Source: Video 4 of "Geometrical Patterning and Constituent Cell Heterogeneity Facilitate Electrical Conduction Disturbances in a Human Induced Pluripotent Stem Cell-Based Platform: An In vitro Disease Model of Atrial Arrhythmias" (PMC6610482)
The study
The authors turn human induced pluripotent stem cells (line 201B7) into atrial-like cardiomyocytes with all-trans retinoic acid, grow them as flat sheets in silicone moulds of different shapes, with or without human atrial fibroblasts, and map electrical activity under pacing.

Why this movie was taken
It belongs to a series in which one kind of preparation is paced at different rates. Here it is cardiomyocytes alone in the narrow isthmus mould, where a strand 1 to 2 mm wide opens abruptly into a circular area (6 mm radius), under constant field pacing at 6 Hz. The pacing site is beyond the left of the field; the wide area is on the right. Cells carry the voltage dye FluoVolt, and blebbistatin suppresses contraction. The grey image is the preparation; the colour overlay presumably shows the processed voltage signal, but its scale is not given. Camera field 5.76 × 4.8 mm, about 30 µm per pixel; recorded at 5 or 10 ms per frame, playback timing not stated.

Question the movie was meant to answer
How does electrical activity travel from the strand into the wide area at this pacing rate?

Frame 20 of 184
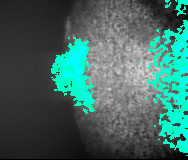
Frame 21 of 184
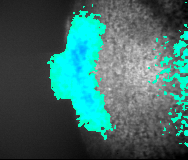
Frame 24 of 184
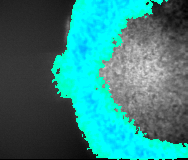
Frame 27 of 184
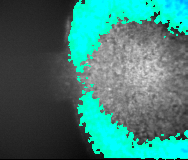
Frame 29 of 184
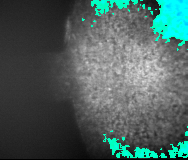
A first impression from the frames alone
The flank refires after a shorter displayed rest than the rest at which the axis blocks. Seen: far flank tissue still shows the previous beat at frames 20–21, yet the leading limb excites it by about frames 24–25, a rest of some 3–4 frames. The near axis is almost clear by frame 18 and the front reaches it around frames 23–24, a rest of at least 5–6 frames, yet it does not fire. In the second blocked beat, the far flank clears around frames 51–52 and is excited by about frame 55, while the near axis is clear by frame 47 and silent when the front arrives at frame 54. Inference: displayed rest does not predict which path conducts. Flank cells may recover excitability faster, be better coupled, or receive a straighter, stronger front. Dim flank signal dropping below threshold early would make flank rest look longer, so it would not create this result.

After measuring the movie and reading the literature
Displayed rest does not predict conduction block
In a fast-paced human heart-cell sheet, the lower edge refires after a shorter visible rest than the centre that stays silent; more than half of that gap disappears when unequal signal size is allowed for, and the small remainder fits ordinary weakening of a wave in half-recovered tissue, a cause not tested here.

The decisive test, recovery measured on raw voltage, cannot be run: the overlay hides everything below an unlabelled cut-off.

The sheet is paced so fast that only every second impulse crosses its centre. On the alternate impulses the wave leaves the strand, dies a short way along the axis, and survives as two limbs round the edge. The first reader saw the far edge refire after a shorter blank gap than the silent centre had, and inferred that rest does not decide which path conducts.

As displayed this holds for the lower limb in 5 of 5 alternate beats: 5.3-5.7 frames against 8.1-9.7. Across pixels near the front, displayed rest carries no information about firing (AUC 0.46-0.52). It is not edge against axis, though: axial tissue nearer the mouth fires after 3.7 frames, and the far upper limb matches the blocked axis in 3 of 5 beats. The contrast recurs in the only other independent movie with block, at 7 Hz, apparently the same dish.

Part of it is display. The blocked axis has a smaller signal than the far lower limb, so a fixed cut-off hides it earlier in recovery. Measuring each pixel at a fraction of its own peak shrinks the gap in 35 of 35 setting-by-beat comparisons, by at least 57%. It does not abolish it: the limb stays shorter in 28 of 35, and in 7 of 7 settings in the 7 Hz movie. With a lower assumed zero the correction cannot be made at all. In the paper's trace, blocked axial tissue is still about a third depolarised when the impulse arrives, so blank does not mean rested.

The remainder fits known physics. The alternate impulse visibly slows, shrinks and vanishes just past the least-rested axial tissue, while the edge waves start in well-rested tissue. That weakening causes the block is inferred; coupling, refractory period and current were not measured. Intrinsically faster edge cells are unlikely but not excluded: durations nearly match at 4 and 5 Hz. Rest does matter locally. In the 7 Hz movie, with the previous beat fired, longer rest favours firing in 2,094 of 2,553 pixels (median AUC 0.71).

The paper reports the block and proposes mild source-sink mismatch plus uneven refractoriness; it shows no rest comparison. Simulations already hold that source strength, not refractoriness alone, decides block. Separately, as served here this movie and Video 5 are identical and run at 6.5 Hz, matching Figure 6F rather than 6E.

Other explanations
1. Rest governs, but each site has its own cut-off or gain (0.45, compatible with A). For: in Video 6, using only beats whose predecessor fired, longer rest goes with firing within a pixel: median AUC 0.71, above 0.5 in 2,094 of 2,553 pixels; axis 0.83 (276 pixels). Against: below 0.5 in 305; with own-peak correction the lower flank shows almost no fired-failed difference. The earlier 0.93 was inflated by missed beats.
2. Flank recovers intrinsically faster (0.15). Against: at 4 and 5 Hz, displayed durations nearly match (axis 15-16, flank 14-15; axis 10-13, flank 11-13); proximal axis also fires early. For: Video 6 lower flank keeps a lower displayed cut-off than axis.
3. Better flank coupling (0.1): B crosses the lower flank faster than the axis; no connexin data, untestable here.
4. Straighter, stronger flank front (0.5 as contributor to B). For: non-isthmus sheet conducts after 2-3 displayed frames, but another dish and gain. Against: the blocked front is concave, not classic expansion block.
5. Flank B signal is blur or passive spread (0.1). Against: onset moves in order along both limbs in 5 of 5 beats.

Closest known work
PMC6610482 (source, opened): same recordings, same block, both candidate causes; no rest comparison.
PMC3817246 (opened by keyword): simulations in which safety factor decides success, recalling the authors' earlier result that reduced source-sink ratio "rather than solely refractoriness" caused unidirectional block. Nearest principle. Left as new: only a displayed-rest comparison in one human atrial-like sheet.
PMC3904970 (opened by keyword): thin-to-thick failure with reduced sodium current in rabbit models; no rest comparison.
PMC4533242, PMC5874259, PMC7733572 (abstracts only): source-sink block in infarct borders; rate-dependent pulmonary vein block in a patient.

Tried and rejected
One displayed-rest cut-off for all pixels: fails. Pure display artefact, my first verdict: withdrawn, since the sign survives in 28 of 35 and repeats in Video 6. "Does not repeat", also withdrawn. Video 6 within-pixel AUC 0.93: replaced by 0.71 after removing missed-beat circularity. Spliced frames: only blank frames repeat. Flank dimness: the far lower flank is the stronger signal.

